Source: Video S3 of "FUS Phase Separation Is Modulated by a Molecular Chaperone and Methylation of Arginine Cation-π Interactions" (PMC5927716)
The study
The authors examine what controls the phase behaviour of FUS, using purified protein, SH-SY5Y cells and cultured Xenopus laevis retinal neurons. They change arginine methylation and arginine or tyrosine number in FUS, and test FUS-binding proteins, including the nuclear import receptor transportin 1 (TNPO1).

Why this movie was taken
To look at TNPO1 outside the nucleus, in living axons. Capped mRNAs are injected into dorsal blastomeres of four-cell embryos; eye primordia from stage 34 embryos are cultured on laminin for 24 hours. The movie shows distal axon shafts of neurons described as expressing normally methylated FUS (ADMA FUS). Red is mCherry-tagged TNPO1, the only channel shown; whether FUS-GFP is also expressed here is not clear. Single panel, dark background, no cell outline marker. The printed clock runs from 1 to 50 sec over 50 frames, about 1 s apart. Scale bar 10 µm. The direction of the cell body is not marked.

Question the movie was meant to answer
How is TNPO1 distributed along distal axon shafts, and does that distribution change over time?

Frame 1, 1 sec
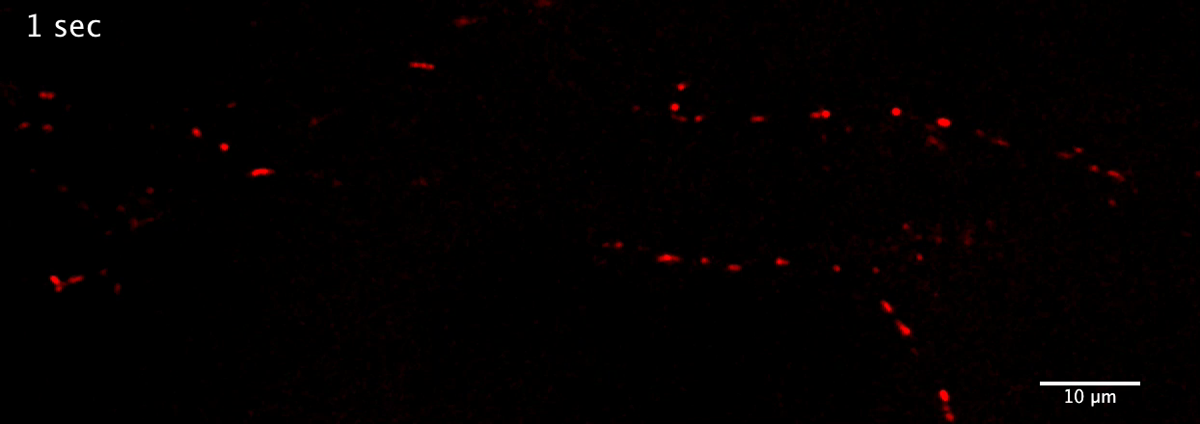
Retinal neurons export more than membrane cargo into their axons: RNA-binding proteins such as FUS travel there with mRNA in granules, which in other work supply local protein synthesis far from the cell body. TNPO1 is best known as the importin that binds the C-terminal PY-type nuclear localisation signal of FUS and carries it through nuclear pores, where RanGTP releases it. No nucleus lies in a distal shaft, so TNPO1 here would have to do something else, perhaps chaperoning FUS and restraining its condensation, a process also tuned by arginine methylation.

At the first time point mCherry-TNPO1 is already concentrated in discrete puncta, strung in single file several micrometres apart along at least two thin axons, one of which turns sharply. With no outline marker, these rows are what reveal the shafts. Most puncta are near a micrometre or less across; a few are elongated to about 2 µm along the axon, which could be clustered particles, or granules moving during exposure. Little diffuse signal shows between them, though a dim soluble pool could fall below the display threshold. The puncta may be FUS-containing granules, vesicle-associated TNPO1 or aggregates of the overexpressed fusion; one channel cannot separate these. Whether they travel needs later frames.

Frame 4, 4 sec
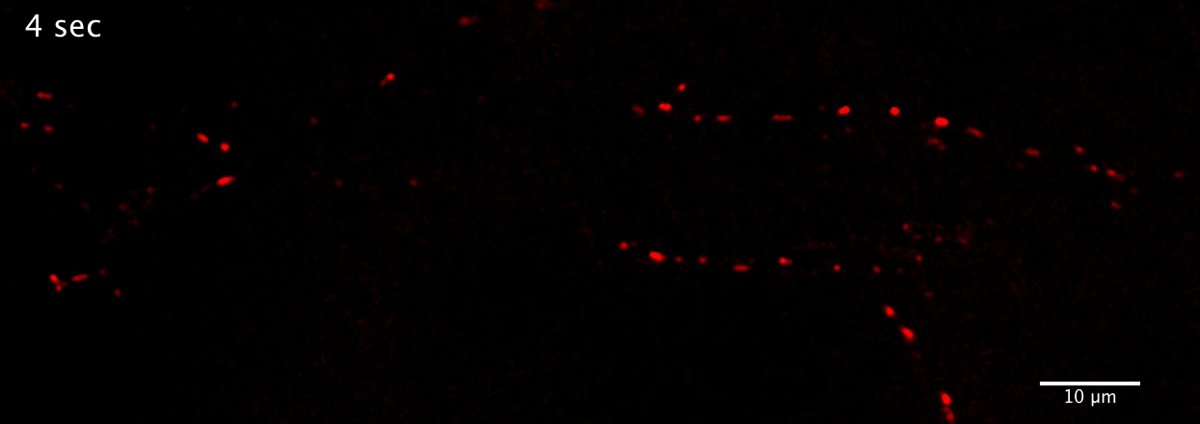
Axons are hauling part of their TNPO1 while the rest stays parked. One bright punctum runs steadily along its path, covering about 3.7 µm in 3 s (roughly 1.2 µm/s). Another covers a similar distance but slows from about 2 to 0.7 µm/s as it rounds a sharp bend in its shaft. Diffusion would not give such directed runs; the speed fits fast axonal transport by kinesin or dynein on microtubules, though no motor is labelled here.

In the upper of the two long axons, two adjacent puncta part in opposite directions, one leaving at about 1.1 µm/s and its brighter neighbour setting off after a brief pause. Traffic is thus bidirectional, but which way is retrograde is unknown. Nearby puncta, and most in the lower axon, barely move, so whole-axon drift is excluded.

The slowing punctum shortens from a streak to a compact spot, favouring motion during exposure for at least some elongated shapes. TNPO1 is probably riding on granules or vesicles, although moving aggregates remain possible.

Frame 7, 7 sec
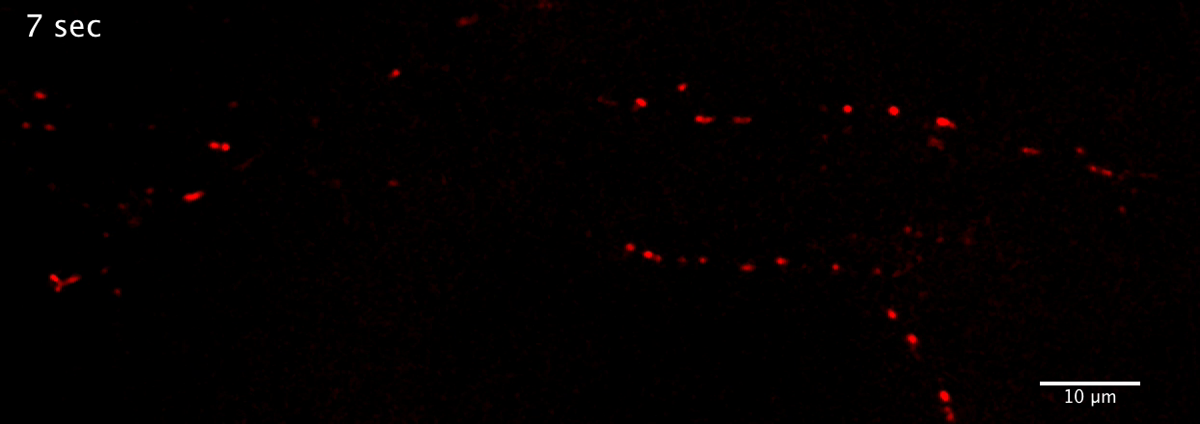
The axons keep sorting their TNPO1 into moving and parked carriers, and a pause can end in a step backward. The carrier that had slowed just past the sharp bend backs up almost 1 µm in 2 s and then waits, as a tug-of-war between opposing motors or the recoil of a tether would produce. The bright elongated punctum farther along covers about 3.5 µm at a steady 1.2 µm/s, while a dim streak appears to pass it the other way, suggesting separate motors or tracks in the same shaft.

In the upper long axon several puncta run the same way at roughly 0.8 to 1.4 µm/s. A faint one reaches a parked bright punctum until the two are no longer resolved, and two others converge similarly; fusion, docking and simple overlap look alike here. Elsewhere a punctum advances for 2 s and halts about 1 µm from a stationary neighbour without merging. A shared pausing site, such as a microtubule end or stalled cargo, is possible.

The lower axon stays mostly parked, apart from two puncta drawing closer at one end. TNPO1 distribution therefore changes by displacement of discrete carriers, with no visible dispersal into the axoplasm.

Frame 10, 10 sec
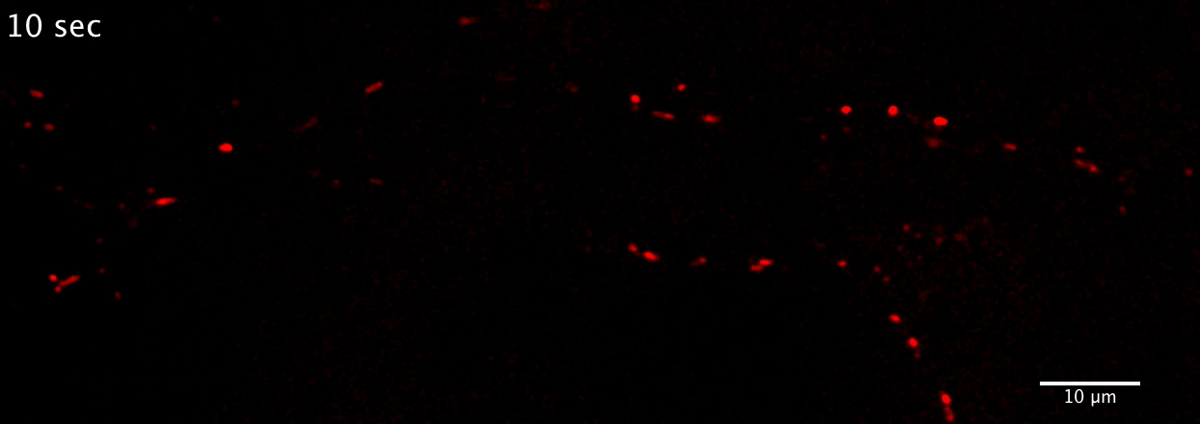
The axons keep driving individual TNPO1 carriers at their own speeds, which fits motors being engaged and released carrier by carrier. The bright elongated carrier holds its course at about 1 µm/s, while the dim streak, now on a parallel but separate line, runs the opposite way at roughly 2.2 to 2.7 µm/s. A third punctum creeps at about 0.5 µm/s, then jumps to 1.3 µm/s and stretches as it does so, further support for motion blur.

Carriers also meet. In one close pair, the mobile member moves about 1 µm into its stationary partner, leaving a single compact spot; this could be fusion, docking or overlap below the resolution limit. In the lower axon two puncta approach each other at about 0.5 µm/s until they touch, still offset sideways. In the upper axon an elongated punctum resolves into two, so some elongation reflects neighbouring particles. Three bright upper-axon puncta remain parked, and no carrier visibly dissolves.

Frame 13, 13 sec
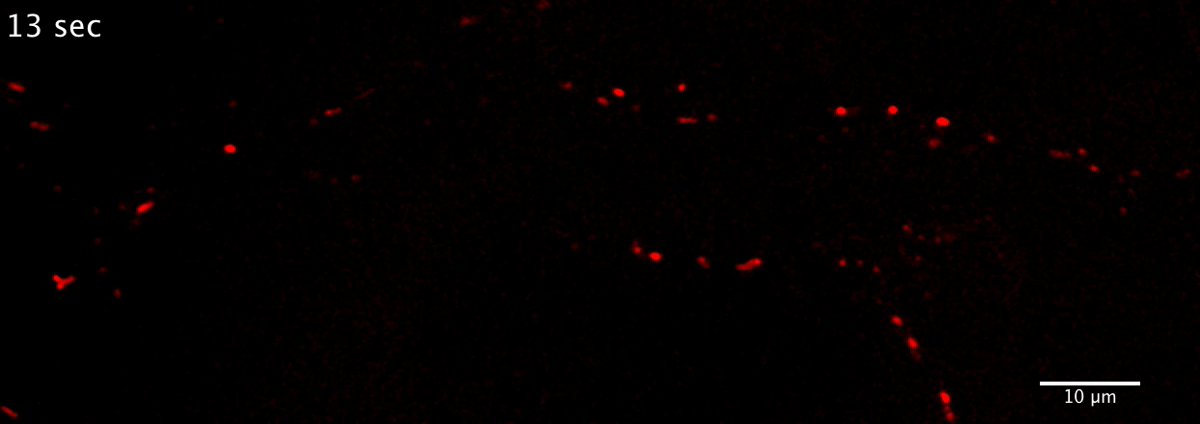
The axons show that their TNPO1 carriers can pass one another without pooling their contents. In the upper axon an elongated carrier runs at about 2 µm/s beneath a parked bright punctum and straight over a faint stationary one, which is still there afterward. The parked punctum then sets off the same way, reaching about 1.2 µm/s, so parking is reversible; motor activation or release from a tether would explain this, but the close timing may be chance.

Near the sharply turning axon, two carriers heading in opposite directions at about 1.6 and 2.2 µm/s overlap for one second and emerge on opposite sides. Another upper-axon punctum advances at about 0.8 µm/s and leaves a dimmer one at its starting point, by fission or by separation of overlapping particles.

These passages make overlap more likely than fusion for at least some earlier "mergers". The touching lower-axon pair creeps along together without rounding into one body. Most upper-axon runs share one direction, still unassigned.

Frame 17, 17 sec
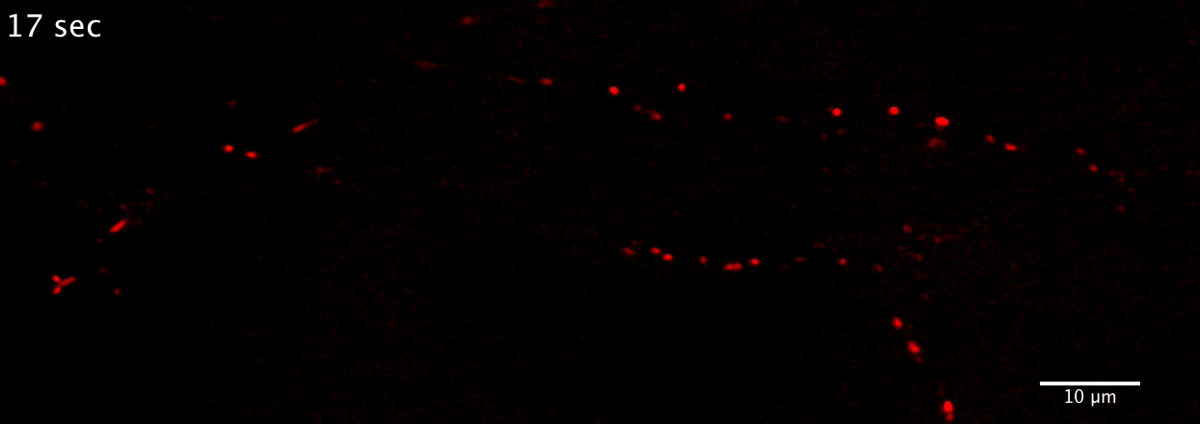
The axons now separate TNPO1 bodies that had only looked single. Near the sharply turning axon, a compact bright punctum stretches, then yields a carrier that leaves at about 1.4 µm/s and stops roughly 2.3 µm away. It emerges on the side opposite to the one where a carrier joined this spot by 10 sec, continues that carrier's course, and leaves behind a body about as bright as the original parked one. A carrier that paused at a parked neighbour for some 5 s and then resumed explains this best, though the two could have exchanged places. In the lower axon, the pair that touched at 10 sec also parts, each still on its own offset line and in its original order, to about 2 µm apart. Neither case needs fission of one granule.

Motor runs stay intermittent. The long-running elongated carrier slows to about 0.4 µm/s and shortens, then regains 1 µm/s and lengthens, while an upper-axon carrier decelerates from 1.7 to 0.8 µm/s and becomes compact, again favouring motion blur. The upper-axon punctum that had just set off halts almost at once, although its fast neighbour continues at about 1.5 µm/s or more, so the two are probably not coupled. Several bright puncta remain parked, and none visibly disperses.

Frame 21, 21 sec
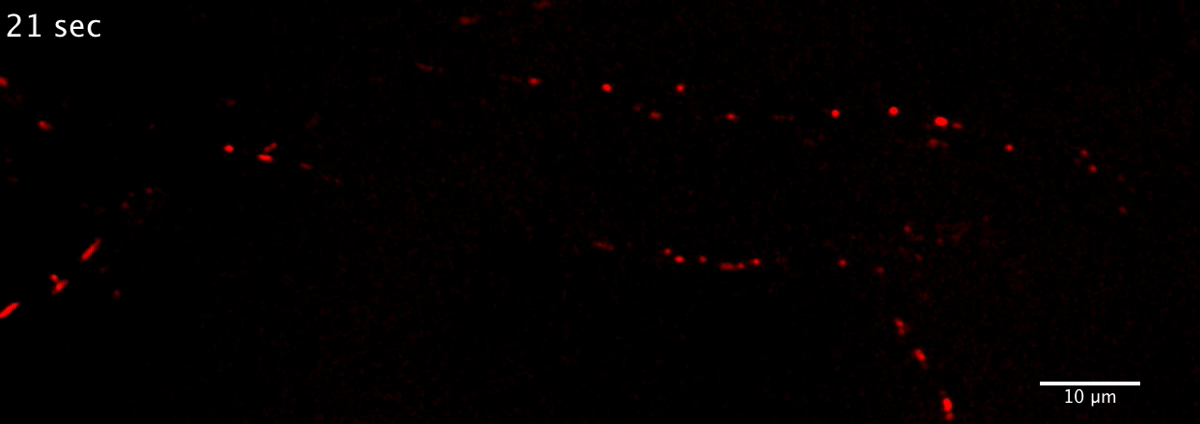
The axons keep restarting stalled TNPO1 carriers rather than losing them. The long-running elongated carrier slows to about 0.4 µm/s and becomes compact just short of a faint parked punctum, then runs over that position at about 1.3 to 1.5 µm/s and lengthens again. A roadblock or brief motor disengagement could explain the pause; part of the lengthening may be overlap with the parked punctum. Another bright carrier enters heading the opposite way, at roughly 2 µm/s.

In the upper axon a carrier covers about 3.5 µm at roughly 0.9 µm/s, reaching the edge of a bright parked punctum without visibly merging. In the lower axon a second close pair advances about 1.2 µm together, spacing kept, which suggests linked or co-transported cargo, while a neighbour leaves the other way at about 0.7 µm/s.

Near the sharply turning axon, a three-lobed cluster tightens as one arm draws in, but its lobes, together since the start, have not rounded up in 20 s. Purified FUS droplets of similar size in the same study become nearly round within about 5 s of contact, so tethering or clustering is likelier than fusion of liquid droplets here.

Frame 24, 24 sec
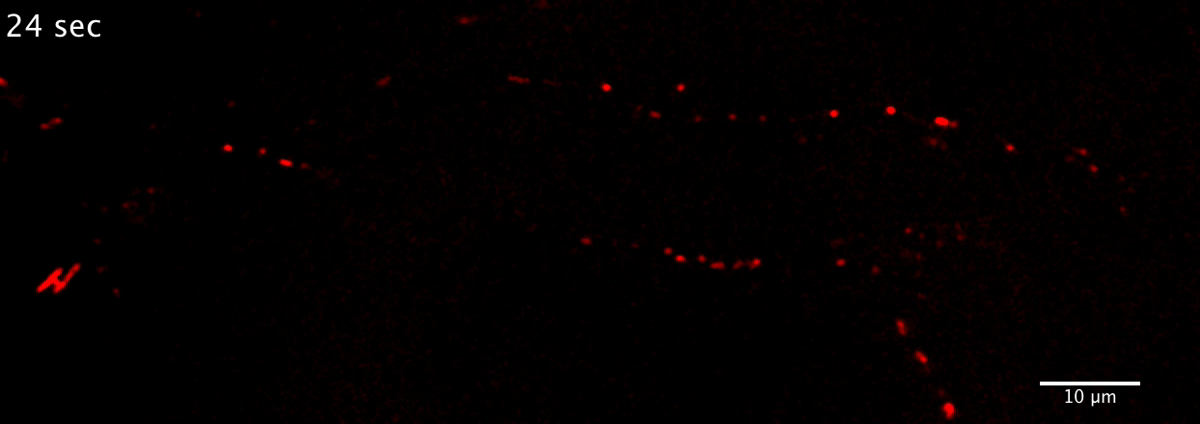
The axons now route oppositely moving TNPO1 carriers into one stationary cluster, which seems to lie where their tracks run closely side by side. The newly arrived carrier runs at about 1.9 µm/s up to the three-lobed cluster, while the long-running carrier approaches from the other side, slowing from about 1.6 to 0.5 µm/s before stretching into contact. Their signals join, but the two bodies still lie as parallel, offset bars bridged by the cluster. That fits docking or overlap better than fusion. The faster carrier stays about 3 µm long, more than 1 s of travel plus optical blur should produce, so it is probably a tubular organelle or a train of particles.

Smaller carriers pass their neighbours as well. In the upper axon, a dim carrier that ran up to a parked punctum from the far side briefly brightens it, then streaks on and stops about 3 µm beyond, while the parked one returns to its former brightness. That is passage over a parked body rather than release from a cluster. Elsewhere, a dim body resolves into two about 1.3 µm apart. Most bright upper-axon puncta stay parked.

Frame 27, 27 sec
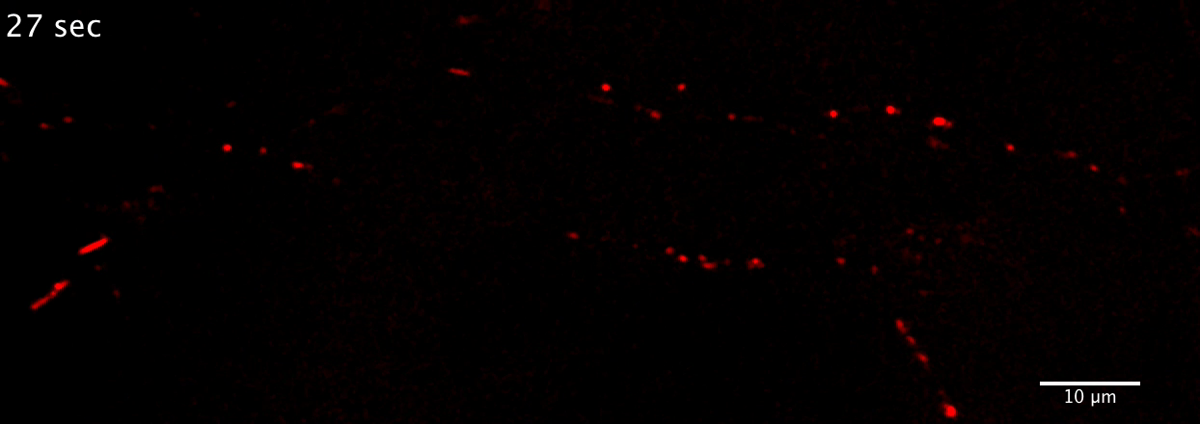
The axons let oppositely moving TNPO1 carriers through the shared cluster rather than docking them there. The roughly 3 µm carrier most simply continues past at about 1.7 to 2 µm/s, without slowing or losing length, while the long-running carrier first compacts, then emerges on the other side, its tip advancing at about 1.3 µm/s. A bright remnant of the cluster stays behind, still touching it. Overlap on neighbouring tracks therefore now looks likelier than the docking I offered at 24 sec, though two reversals at contact cannot be strictly excluded.

In the upper axon, an elongated carrier covers over 5 µm at about 2 µm/s while a faint streak runs the opposite way past a parked bright punctum, so both directions operate beside stalled cargo. In the obliquely running shaft, an elongated punctum yields a small one that stops about 2 µm away, again by fission or separation of neighbours. The brightest upper-axon puncta remain parked, and no carrier visibly disperses.

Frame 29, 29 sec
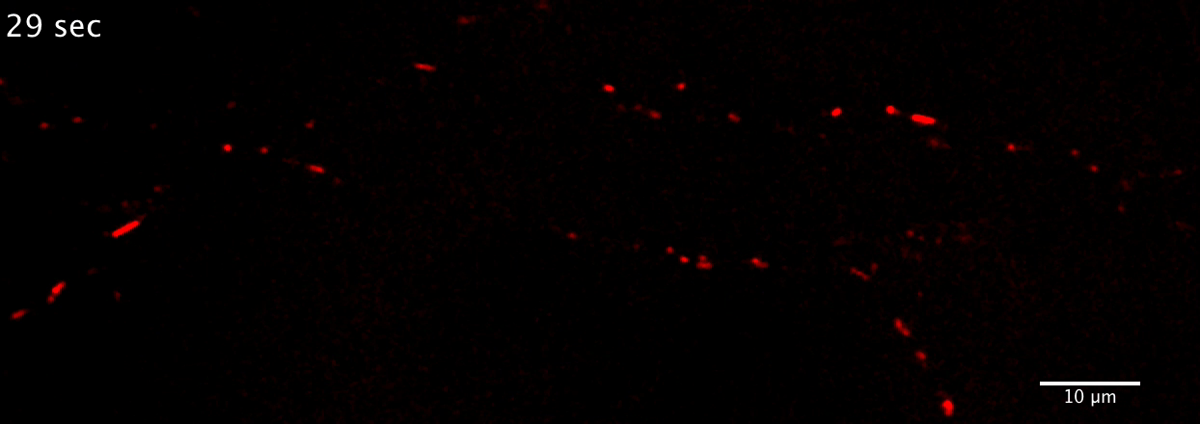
The axons now mobilise even one of their brightest stalled TNPO1 bodies. The large upper-axon punctum shifts at about 0.5 µm/s, then 1.2 µm/s, stretching slightly along the shaft and leaving no bright remnant. Whole-body departure fits motor activation or untethering better than fragmentation; immobility therefore does not show that a bright body is a permanently stuck aggregate.

Near the sharply turning axon, the long-running carrier separates fully from the shared cluster, its tip advancing at about 1.4 then 1.0 µm/s, while the cluster stays put as a two-lobed body. The oppositely moving carrier continues at 1.8 to 1.9 µm/s, still about 3 µm long. Both continued exits further favour passage over reversal.

In the lower axon, a punctum accelerates from roughly 0.7 to 1.5 µm/s and becomes a streak, closing on a stationary neighbour. In the oblique shaft, a small middle punctum becomes unresolved beside its elongated neighbour, by joining or overlap. Most other puncta stay parked.

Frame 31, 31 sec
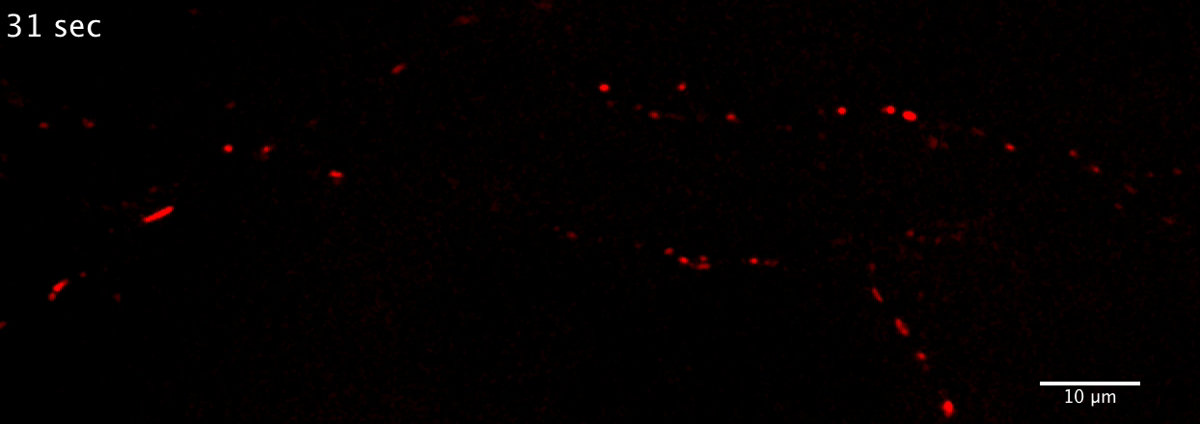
The axons now halt a mobilised TNPO1 body, so its departure bought only a short run. The large upper-axon body slows from about 1.0 to 0.4 µm/s and shortens from roughly 2.4 to 1.5 µm, ending about 2 µm (centre to centre) from a parked punctum. Motor disengagement or local obstruction fits, and the shortening again favours motion blur. Farther along, a faint carrier passes another parked punctum at over 2 µm/s, while the elongated carrier ahead of it in the same axon rounds the sharp bend at about 1.3 µm/s.

A carrier from the lower axon goes by its stationary neighbour and turns into the oblique shaft at about 1.6, then 1.2 µm/s. That makes a continuous track, at a bend or branch, likely.

Beyond the sharp bend, the long-running carrier leaves the field as the opposing one continues at 1.8 µm/s, still 3 µm long; passage through the cluster is now hard to doubt. Close by, a dim carrier stretches into a 3 µm streak that points at a parked punctum, which is about twice as bright by 31 sec as a second dim carrier also reaches it. The streak is therefore a fast run into overlap, not dispersal of TNPO1.

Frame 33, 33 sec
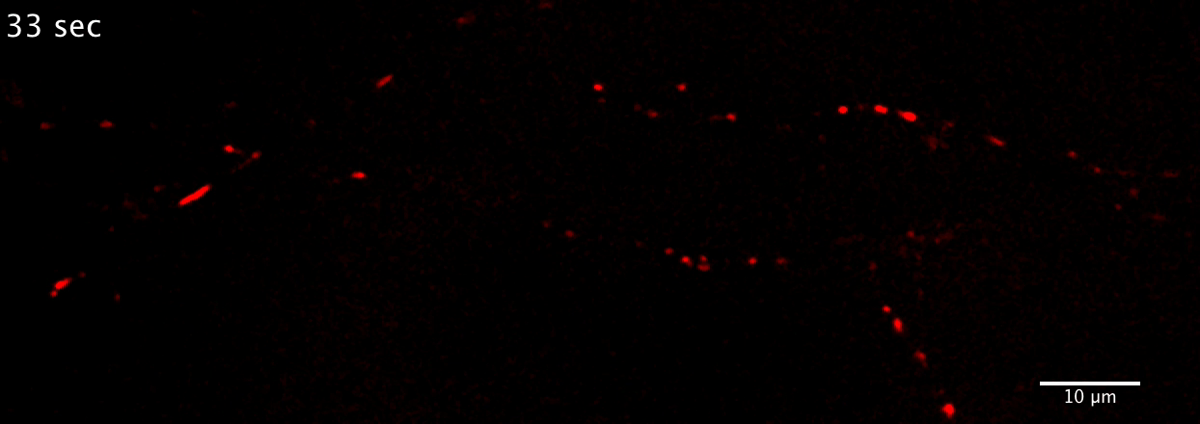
The axons restart some stalled TNPO1 carriers while slowing others, so individual carriers, rather than whole shafts, appear to be regulated. In the upper axon the large body stays halted, but the formerly parked punctum about 2 µm from it sets off at roughly 0.2, then 0.7 µm/s, widening the gap to nearly 3 µm. Another carrier goes from about 0.3 to 1.1 µm/s and stretches. The carrier that turned into the oblique shaft does the reverse, slowing from about 1.3 to 0.6 µm/s and becoming compact about 2 µm short of an elongated neighbour, without contact.

The 3 µm carrier has travelled beyond the two-lobed cluster, at 1.9, then about 2.3 µm/s. It keeps its length but now bends slightly, which fits a flexible tubule or a train of particles following its track better than a rigid rod.

Ahead of it, where another shaft crosses, the dim carriers that had just arrived at a parked punctum move on. A faint strand, beaded by a small body midway, links that punctum to its bright neighbour for about a second and then separates into a tail on each. Passing carriers explain the strand more simply than a thin tubule; no transfer of TNPO1 is demonstrated.

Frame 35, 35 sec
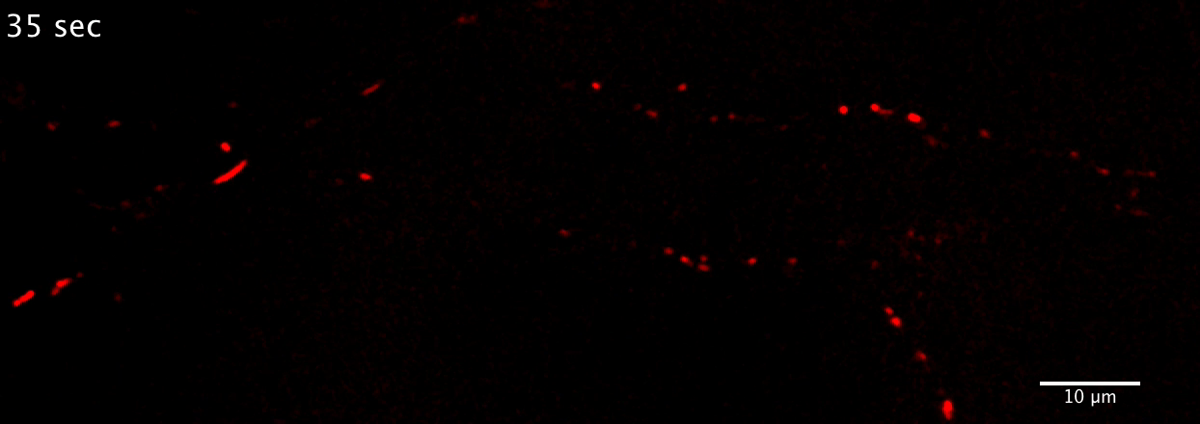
The axons bring a second fast TNPO1 carrier along the route of the 3 µm one. Near the sharply turning axon, the newcomer, at least 2 µm long and slightly beaded, advances at about 2.2 µm/s to within roughly 2 µm of the two-lobed cluster. The first carrier continues ahead at 2.0 to 2.2 µm/s and visibly curves, as a flexible tubule or train would. Their shared direction and speed suggest the same motor type and polarity. A dim punctum moves toward the first carrier and becomes unresolved against it, while its former partner is compact again, so the strand between them was transient.

In the upper axon, one streak covers about 1.2 µm, then stops and becomes compact, again favouring motion blur. A dim punctum appears between the large body and its neighbour and ends beside the latter, probably a passing carrier, although fission is possible. In the oblique shaft, the slowed carrier and its neighbour creep into contact without visibly rounding up. Most other puncta stay parked.

